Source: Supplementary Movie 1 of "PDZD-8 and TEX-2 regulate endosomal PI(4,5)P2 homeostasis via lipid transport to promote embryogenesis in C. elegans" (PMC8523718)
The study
The authors remove SMP proteins, a family of endoplasmic reticulum-anchored proteins with a lipid-harbouring domain, from C. elegans, and film the first division of the embryo to test whether these proteins influence the distribution of the membrane lipid PI(4,5)P2.

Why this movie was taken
It is the first comparison of normal embryos with embryos lacking the whole family. Left panel (WT): wild-type control. Right panel (QKO): quadruple knockout lacking all four SMP proteins (pdzd-8; tex-2; tmem-24; esyt-2). Both express mCherry::PH-PLCδ1, a biosensor that binds PI(4,5)P2. It is shown in inverted grey, so darker means more signal. Each panel is a live spinning disc confocal view of the equatorial plane, one image every 5 s. The printed clock (min:s) runs from 00:00 to 13:00, covering polarity establishment, mitosis and cytokinesis. Image size 56.54 µm x 39.82 µm, apparently per panel; no scale bar is seen.

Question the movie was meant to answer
Where is the PI(4,5)P2 marker in the embryo over this period, and does its distribution differ between WT and QKO?

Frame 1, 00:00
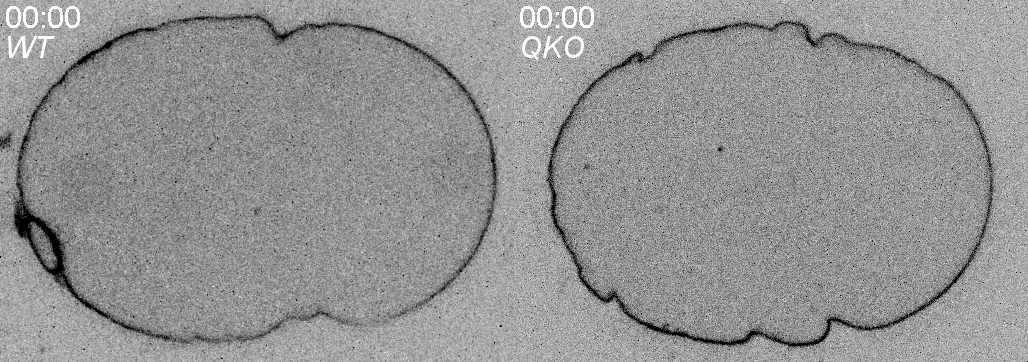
Each panel shows a one-cell C. elegans zygote. PI(4,5)P2 lies mainly in the inner leaflet of the plasma membrane, where it helps link membrane to the actomyosin cortex and supports cytokinesis. In this zygote, the sperm centrosome is known to trigger cortical flow toward the future anterior, sorting PAR proteins before the first mitosis. SMP proteins are ER-anchored and could move lipids at ER–plasma membrane contacts, so removing all four tests whether they shape where PI(4,5)P2 accumulates.

Both embryos appear to be establishing polarity: the cortex is contracting, folding the membrane inward near mid-length as an early pseudocleavage furrow. In QKO, several more folds ruffle the presumed anterior half while the opposite pole is smooth, as expected when contractility has withdrawn from the posterior. The WT polar body, a strongly labelled ring pressed against the membrane, marks the anterior; two faint round areas near opposite poles are probably the pronuclei.

The PH probe outlines both cells with little cytoplasmic signal, so PI(4,5)P2 is already concentrated at the plasma membrane without SMPs. WT membrane is somewhat stronger anteriorly; QKO shows no large PI(4,5)P2 clusters yet. Folds stack membrane, so darker signal there need not mean more lipid per area.

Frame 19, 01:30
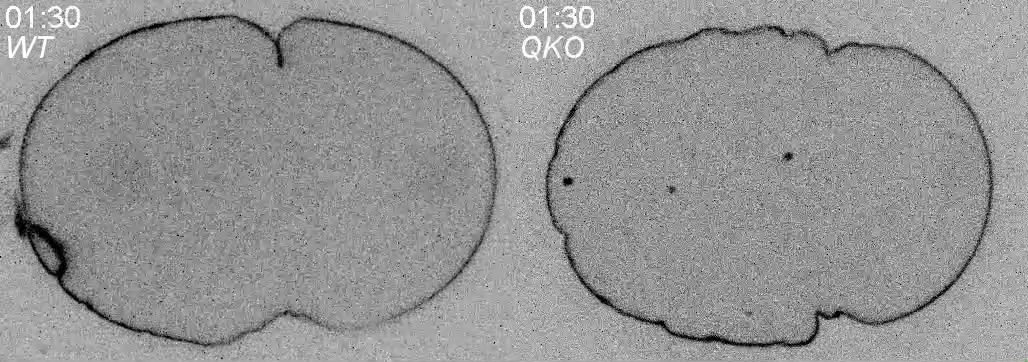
Actomyosin contraction is now pulling the WT pseudocleavage furrow inward. From about 00:45 one side deepens from a notch into a narrow cleft, while the opposite side stays shallow. The cleft's strong PH signal is expected from two apposed membranes and does not by itself show PI(4,5)P2 enrichment. The faint anterior pronucleus also shifts inward a few micrometres, probably starting its microtubule-dependent migration toward the paternal pronucleus.

In QKO, small folds repeatedly form and relax in the anterior half while the posterior stays smooth, so contractile asymmetry is present without SMPs, although its furrow is more irregular.

The emerging difference is internal. QKO contains PH-positive cytoplasmic puncta, small ones already at 00:00 and larger, darker ones by 01:15–01:30; WT shows no comparable puncta. They could be PI(4,5)P2-bearing vesicles or deep membrane infoldings cut in cross-section. Because they can cross the focal plane, their changing number and size do not prove formation or growth.

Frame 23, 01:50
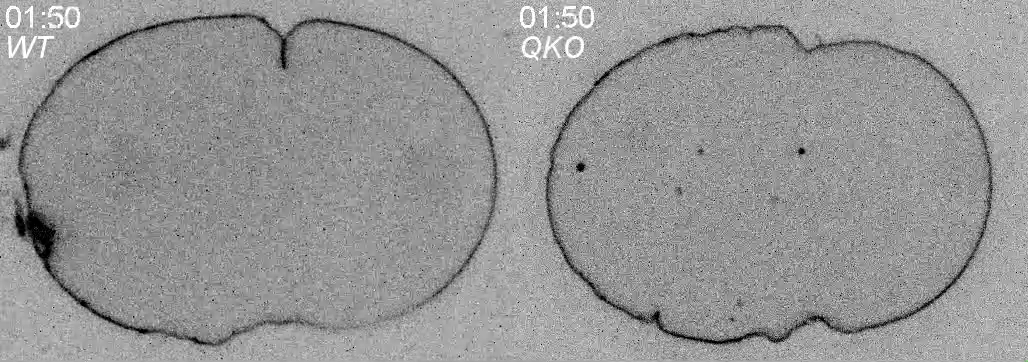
In QKO, at least two PH-positive puncta behave as lasting bodies inside the cytoplasm. One near the anterior pole stays dark throughout, shifting about 2 µm inward, away from the membrane, mostly within the first 5 s. Another near mid-embryo drifts roughly 1.5 µm toward the posterior, fading and darkening as it goes, as expected if it crosses the focal plane. That drift direction fits the known posterior-directed central cytoplasmic flow, though two puncta cannot prove it. Their depth and persistence favour PI(4,5)P2-bearing vesicles or detached membrane over infoldings still joined to the surface; WT still lacks comparable puncta.

Contractility keeps remodelling the QKO cortex: the step-like furrow flank relaxes into a shallower notch, while a small anterior fold sharpens. The WT pseudocleavage cleft holds its depth on one side as the opposite side flattens. The WT polar body's ring closes into a dense mass, probably because it turns or shifts through the optical section rather than gaining PI(4,5)P2.

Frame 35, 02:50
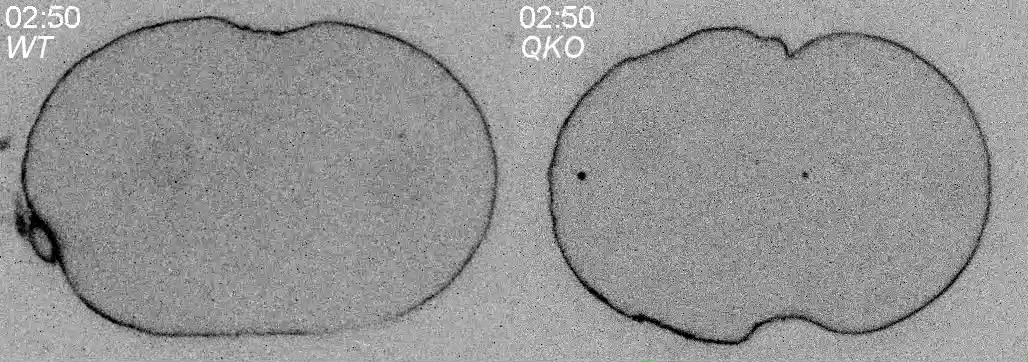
The WT embryo is relaxing its pseudocleavage furrow. The cleft, about 5 µm deep at 01:50, shallows gradually, then opens into a broad dent between 02:40 and 02:50 as the opposite side flattens. Its strong PH signal disappears as the apposed membranes separate, supporting the stacking explanation. The faint anterior pronucleus moves several micrometres inward, consistent with continued migration. Normally actomyosin contractility subsides around this time, allowing regression.

The QKO embryo still contracts at mid-length. Its ragged folds resolve into a clearer constriction on both sides, so a pseudocleavage furrow can form without SMPs. Being out of step with WT may only reflect how the two movies were aligned.

In QKO, the anterior PH-positive body persists, but most smaller puncta fade from view by 02:20–02:30. They may leave focus, fuse or lose PI(4,5)P2; one plane cannot distinguish these. A mid-embryo punctum remains, but two lay close together earlier, so its identity is uncertain. WT cytoplasm still lacks comparable bodies. The WT polar body reopens into a ring, supporting movement through the section.

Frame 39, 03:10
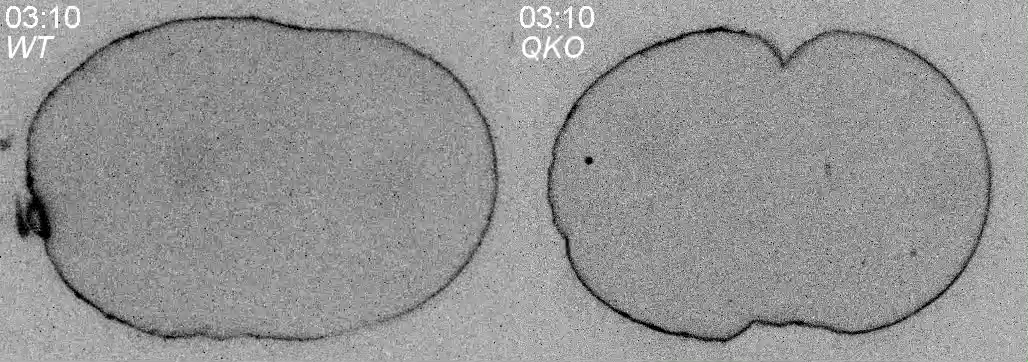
The WT zygote is completing pseudocleavage regression as contractility relaxes: the remaining dent is almost smooth by 03:10. Its second polar body, probably the membrane-attached ring, moves about 3 µm along the surface toward the anterior pole while the adjoining concave membrane rounds out. It may be carried by cortical movement or by the cell's change of shape; its narrowing ring again suggests a turn through the section. The anterior pronucleus appears to continue inward.

QKO contractility now acts unequally around mid-length. One furrow flank sharpens into a V about 1 µm deeper as neighbouring folds smooth out, while the opposite indentation becomes shallower.

The anterior PH-positive body moves nearly 2 µm, in two steps of about 1 µm at 02:55–03:00 and 03:05–03:10, staying compact and strongly labelled. The mid-embryo punctum drifts posteriorly but fades from 03:00, leaving a faint spot. Two small puncta become visible in the posterior cytoplasm from 02:55 and persist, so QKO puncta are not confined to the folding anterior. They may have formed elsewhere or entered focus; WT still lacks comparable bodies.

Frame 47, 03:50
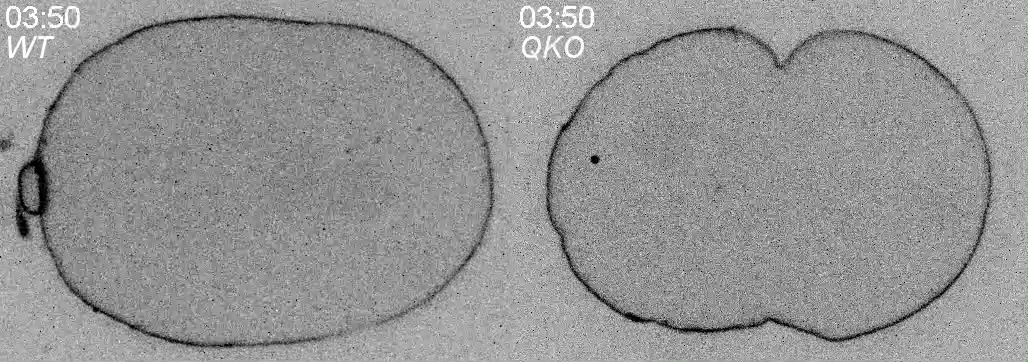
The WT zygote is now bringing its pronuclei together. Microtubules and dynein normally drive this, and the faint anterior pronucleus crosses mid-length until two faint areas nearly meet in the posterior half by 03:50. Its pseudocleavage furrow is gone, leaving a smooth outline. The polar body travels about 3 µm to the anterior pole as its ring opens wide, probably turning into section rather than gaining PI(4,5)P2.

QKO cortex is still contracting. One furrow flank narrows to a slit at 03:25–03:30, then steps and reopens into a V, while the opposite indentation sharpens. Anterior folds come and go. Its faint anterior pronucleus remains far anterior, supporting a developmental offset as the reason its furrow outlasts WT's.

QKO's large anterior PH-positive body barely moves, whereas the other puncta are mostly lost from view by 03:30. A further punctum shows briefly near mid-embryo at 03:45, more than 10 µm from the one still visible near the cortex at 03:30, so it is probably a different body crossing the section. WT also shows a small anterior cytoplasmic punctum and a spot at the membrane around 03:25–03:35, so SMP loss is not needed for small puncta; WT still shows no large persistent body.

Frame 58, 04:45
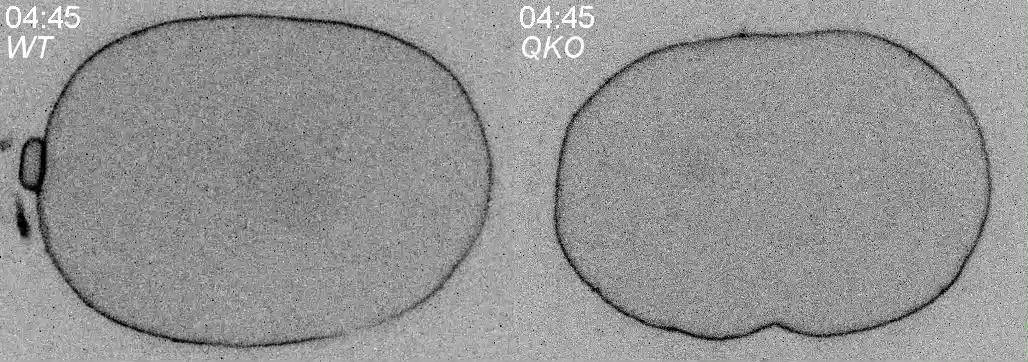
The QKO zygote is now winding down pseudocleavage, as WT did about 1–1.5 min earlier, supporting a timing offset rather than failed regression without SMPs. Its furrow relaxes unevenly: one flank shallows from a V roughly 4 µm deep to nearly flat, while the other flattens by 04:00, re-indents at 04:20–04:35, then eases. Anterior folds also smooth out, as expected when contractility falls. The faint anterior pronucleus has shifted about 3 µm inward, mostly late.

QKO's large anterior PH-positive body shrinks from 04:10 and fades from 04:20, vanishing at 04:35, showing faintly at 04:40 and vanishing again. That flicker at nearly the same place points to a body near the edge of the focal plane rather than PI(4,5)P2 turnover or fusion with the surface. A mid-embryo punctum is distinct only at 04:15–04:25. At 04:45, neither embryo shows clear cytoplasmic clusters.

In WT, the faint pronuclear area moves slightly toward the cell center, probably early centration. The attached polar body slides about 2–3 µm away from a stationary dark body outside the membrane, probably the first polar body held by the eggshell.

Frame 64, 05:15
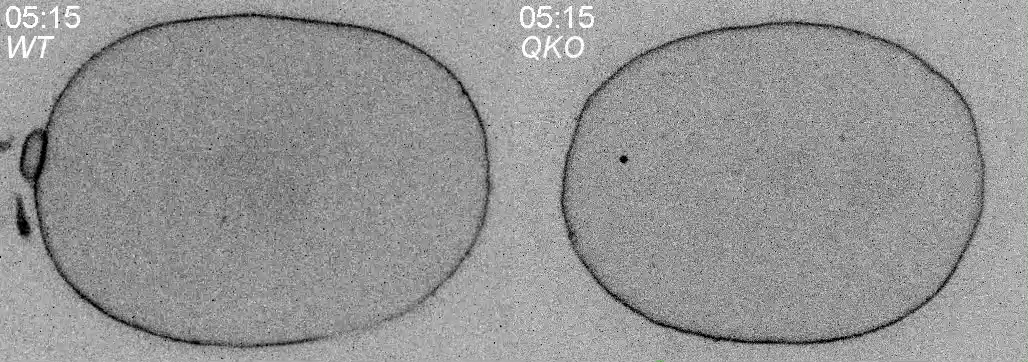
The QKO zygote is now drawing its pronuclei together as its cortex relaxes. Its last indentation flattens by about 05:00, leaving a smooth outline. The faint anterior pronucleus then crosses mid-length, moving roughly 8–10 µm toward the other pronucleus, mostly after 04:55; the two are close but not yet touching at 05:15. This accelerating approach fits dynein-driven pulling along microtubules. WT completed these steps over a minute earlier, and its merged faint area stays near the center.

In QKO, a large PH-positive body shows faintly near the anterior pole at 04:50, dims at 05:00, and is compact and dark from 05:05, drifting 1–2 µm inward. It comes up within about 1 µm of the faint spot at 04:40 and on the same inward path, so it is probably the earlier body returning to focus, which weakens turnover or fusion as explanations. Smaller QKO puncta come and go; WT shows no comparable large body.

Fine inward membrane streaks appear briefly near the posterior cortex in both embryos (04:55–05:05). They resemble the membrane tubes that cortical microtubule-pulling forces draw inward, which occur now and then at the posterior pole of untreated zygotes (PMC2924899), though most are reported in anaphase.

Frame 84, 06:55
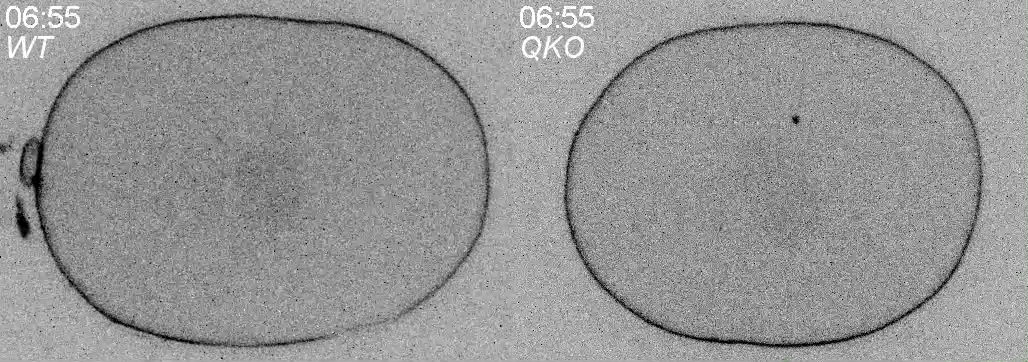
Both zygotes now have quiet cortices and are preparing for mitosis: their outlines stay smooth as the pronuclei settle centrally. In QKO the pronuclei come into contact at about 05:25–05:35, lie along the anterior–posterior axis at 05:50, then move together about 3–5 µm toward the cell center, and by 06:55 appear more transverse. This suggests centration and rotation of the pronuclear–centrosome complex, normally driven by dynein pulling on microtubules. WT pronuclei already lie across the axis by 05:50, then form a more compact central area, probably approaching nuclear envelope breakdown; QKO still lags.

QKO's large anterior PH-positive body persists to 05:30, fades at 05:35 and is lost from view by 05:40. A smaller punctum stays beside the pronuclei from 05:25, weak after 06:00. A second enters view about 6 µm away, nearer mid-length and the cortex, and darkens from 06:40; both are faintly visible together at 06:25–06:30, so they are separate bodies and the second has probably come into focus. WT shows no comparable large body.

The WT polar body slides back about 1 µm along the membrane.

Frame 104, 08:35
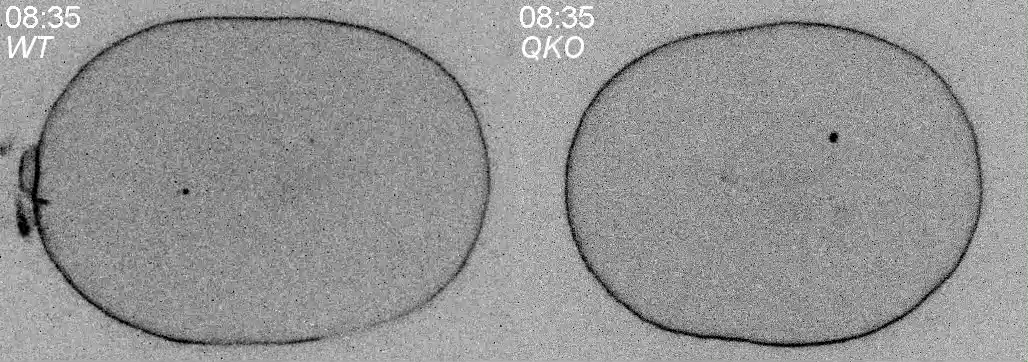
Both zygotes are probably entering mitosis. The WT nuclear area loses contrast from about 07:00 and is largely dispersed by 08:20–08:35, leaving a faint zone drawn out along the long axis, possibly the forming spindle. QKO's nuclear area stays strong until about 08:10, then starts to fade and is still visible at 08:35. This is expected as nuclear envelopes break down and the probe held in the nuclei spreads out; QKO still lags by roughly a minute.

QKO's PH-positive punctum persists as one body, drifting about 4–5 µm posteriorly until about 08:05, then holding its place. It grows from about 0.8 to 1 µm across, through growth, fusion or better focus.

WT now carries a cytoplasmic punctum too, faint at 07:10, fluctuating, and strongly labelled from 07:40 to 08:10. At its best it is as dark as QKO's but about 0.6–0.7 µm across, so neither persistence nor darkness is unique to QKO; size differs more clearly.

At the WT anterior pole, a PH-positive inward projection about 1–1.5 µm long forms beside the polar body from 07:30 and slides along the membrane. It is probably a local infolding, so stacked membrane could explain its strong signal.

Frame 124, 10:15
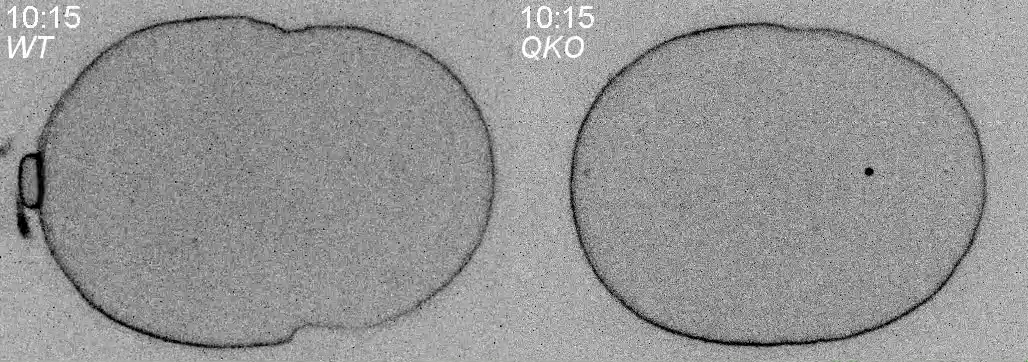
The WT zygote is beginning cytokinesis. Opposing flanks indent by 10:00 and deepen to about 1 µm by 10:15, slightly posterior of mid-length. Normally, signals from the anaphase spindle activate RhoA and assemble a contractile actomyosin ring; posterior spindle displacement would explain the larger anterior side. The shallow furrow shows no strong PH enrichment. QKO has at most a slight dent on one flank, consistent with its lag.

PH-positive bodies begin to rock in both embryos. WT's swings sideways by about 3 µm and back at 09:20–09:40. QKO's large punctum shifts about 5 µm toward the posterior and the long axis, and from about 09:40 swings by 2–4 µm with a cycle near 20 s. Spindle poles are known to rock transversely from about anaphase onset (PMC2924899), so each body may be tethered to an aster or stirred by it.

WT's punctum is joined by a second at 08:40–08:45 and appears 0.8–0.9 µm across at 09:15–09:40, close to QKO's 1 µm. It is lost at 09:45; a punctum nearer the cortex at 10:00 and 10:10 may be the same one.

The WT anterior infolding largely disappears by 08:50, fitting a transient fold. The polar body becomes a sharp ring and slides roughly 2–3 µm after 10:00, perhaps carried by cortical flow during furrowing.

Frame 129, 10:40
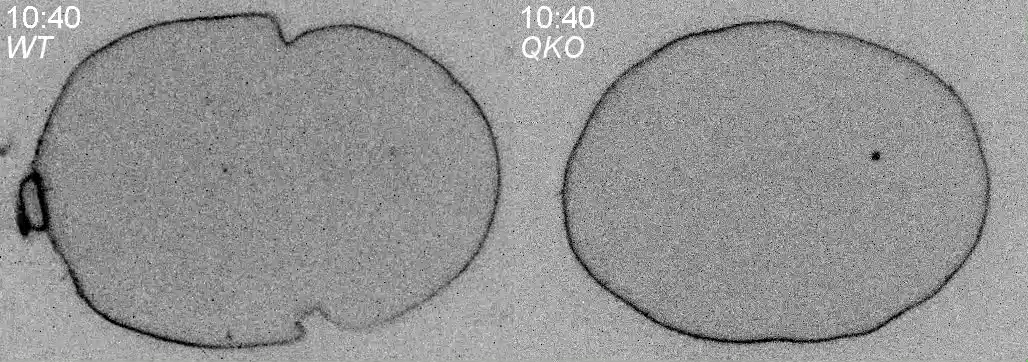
The WT contractile ring is pulling the furrow in: both flanks deepen gradually, from about 1.5 µm to roughly 3 µm by 10:40. The anterior side becomes a steep shoulder, overhanging on one flank after 10:35, perhaps because cortical flow pushes slack anterior membrane against the ring. PH signal along the furrow stays close to that of neighbouring membrane, so PI(4,5)P2 still shows no strong enrichment during early ingression.

QKO is probably in anaphase. It lengthens by about 1 µm, its flanks flatten, and only very shallow dents mark mid-length. Its large posterior punctum keeps rocking on a cycle of about 20 s: it swings sideways by 2–3 µm between 10:20 and 10:25, returns by 10:35, then swings partway back. The steady rhythm fits coupling to the posterior aster better than random drift, although no spindle marker shows this.

WT shows only faint, tiny puncta. Its polar body slides about 2 µm after 10:25 and tilts against the stationary external body.

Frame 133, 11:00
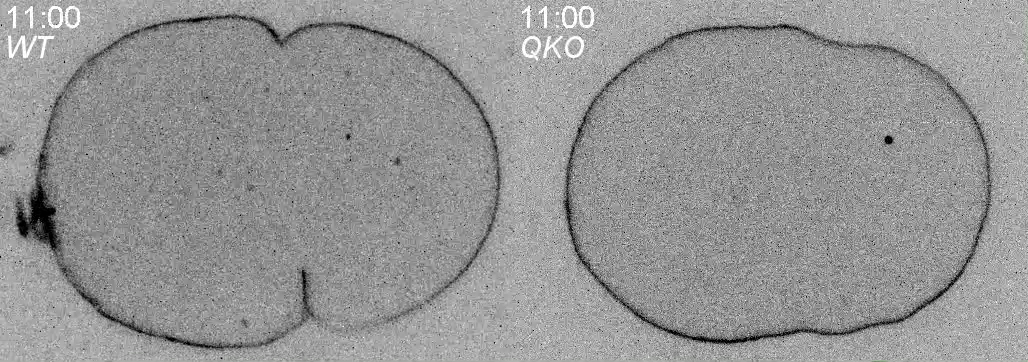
The WT zygote is now constricting mainly from one side. The flank that formed the overhang folds its anterior shoulder against the posterior membrane by 10:45–10:50, then extends as a thin partition reaching about 7 µm inward by 11:00, while the opposite notch stays near 3 µm and its shoulder rounds off. Such eccentric closure of the contractile ring is common in this zygote. The partition's strong PH signal is expected from two apposed membranes, so it does not show PI(4,5)P2 enrichment.

QKO is now beginning cytokinesis: shallow dents posterior to mid-length reach about 1–1.5 µm on one flank and less on the other. It can therefore initiate furrowing without SMPs, about a minute after WT.

QKO's large punctum keeps swinging sideways by about 2 µm every 10 s or so, strengthening the link to spindle-pole rocking. WT shows a few small posterior puncta, none comparably large. The WT polar body's ring collapses into a dense mass with a tiny inward projection, probably by turning or folding.

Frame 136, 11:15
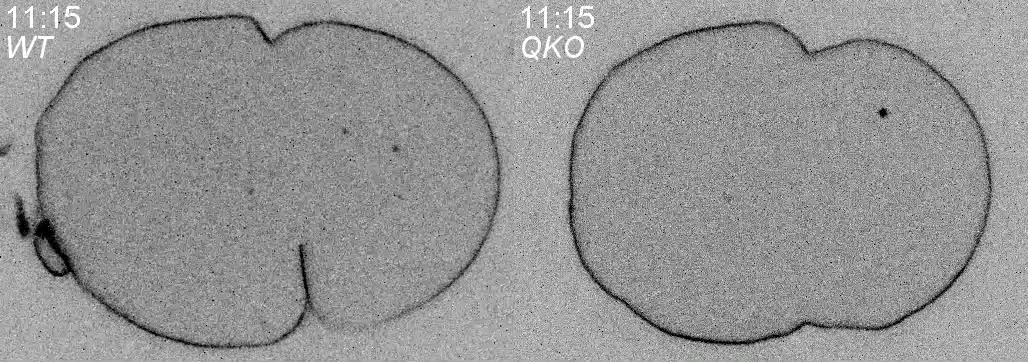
The WT contractile ring keeps closing from one side: the thin partition lengthens steadily, its tip advancing about 2.5–3 µm toward the cell axis, while the opposite notch barely deepens and its anterior shoulder becomes a straighter slope. The partition's PH signal still looks like two apposed membranes, with no distinct PI(4,5)P2 build-up at its tip.

QKO's ring is now clearly constricting. The broad dent on one flank sharpens, mostly after 11:05, into a V about 2.5–3 µm deep, while the other flank reaches only about 1.5–2 µm. Its furrow is therefore also eccentric, and early ingression proceeds without SMPs, with no strong PH enrichment at the V.

QKO's large punctum shifts about 3 µm toward the faster flank, mostly in the first 5 s, with little return; the spindle-pole rocking it may follow could be subsiding. WT puncta remain small.

The WT polar body slides 2–3 µm from the pole and reopens into a ring as the inward projection disappears, supporting turning through the section.

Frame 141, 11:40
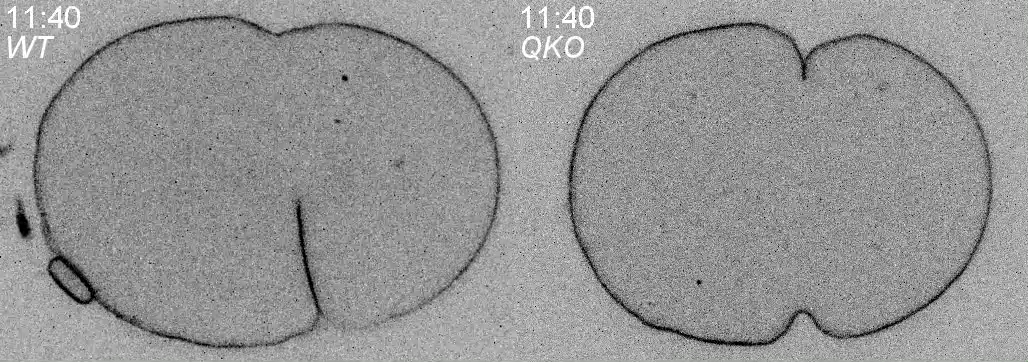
The WT contractile ring continues closing almost entirely from one flank: its thin partition advances steadily by nearly 5 µm, about 1 µm every 5 s, bringing its tip near the cell axis. The opposite notch shallows by about 1 µm, perhaps because cortical tension pulls that slower side flat. The partition's PH signal still fits two apposed membranes without PI(4,5)P2 build-up at the tip.

QKO's ring keeps constricting. The faster flank narrows from a V into a slit by 11:35–11:40, reaching about 5 µm deep, while the slower deepens by roughly 1 µm as a rounded arch. Stacking again explains the slit's stronger signal.

QKO's large punctum moves about 3 µm toward the faster flank, then abruptly fades at 11:35, probably leaving focus. The small anterior punctum visible then is too far away to be the same body. WT now has a compact posterior punctum of similar darkness.

The WT polar body slides 3–4 µm along the membrane toward the ingressing flank, possibly with cortical flow, as its dense end opens into an elongated ring.

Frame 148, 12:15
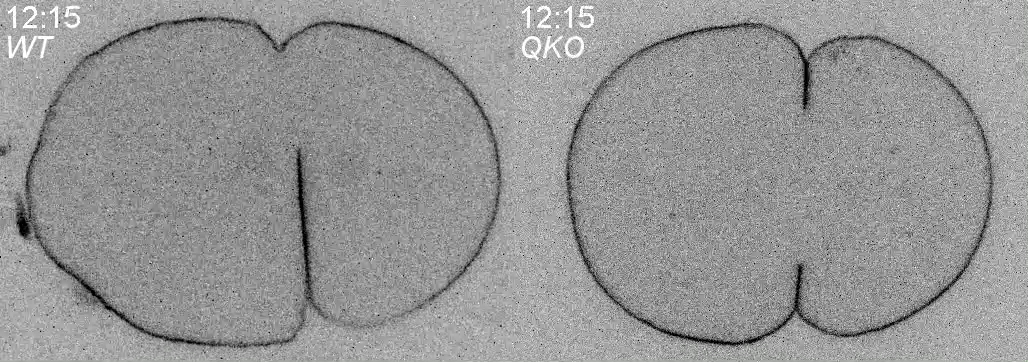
The WT contractile ring still closes mainly from one flank: its partition advances about 5–6 µm, passing the cell axis by 3–4 µm and slowing to a halt by 12:15, while the opposite notch deepens only after 12:05, by roughly 1.5 µm. Faint patches on both sides of the partition may be reforming daughter nuclei.

QKO's ring becomes more symmetric. Its slower flank folds into a slit by 12:00 and gains about 5 µm, while the faster one gains 3 µm, mostly before 12:00. Ring closure thus progresses on both sides without SMPs, with no distinct PI(4,5)P2 build-up at either tip.

WT's anterior membrane bulges against the external body at 11:50, recedes by 12:00, then bulges again at 12:15, perhaps because constriction raises pressure against an unevenly tense polar cortex. Its polar body fades from 12:05, probably leaving focus.

QKO's large punctum lingers as a faint spot until about 11:45 but does not darken again. Faint patches then show under the posterior membrane beside the faster slit (11:55–12:15), perhaps membrane folds grazed by the section. A smaller anterior punctum appears intermittently near the same position. WT's compact posterior punctum fades by 11:50, so similar darkness was short-lived.

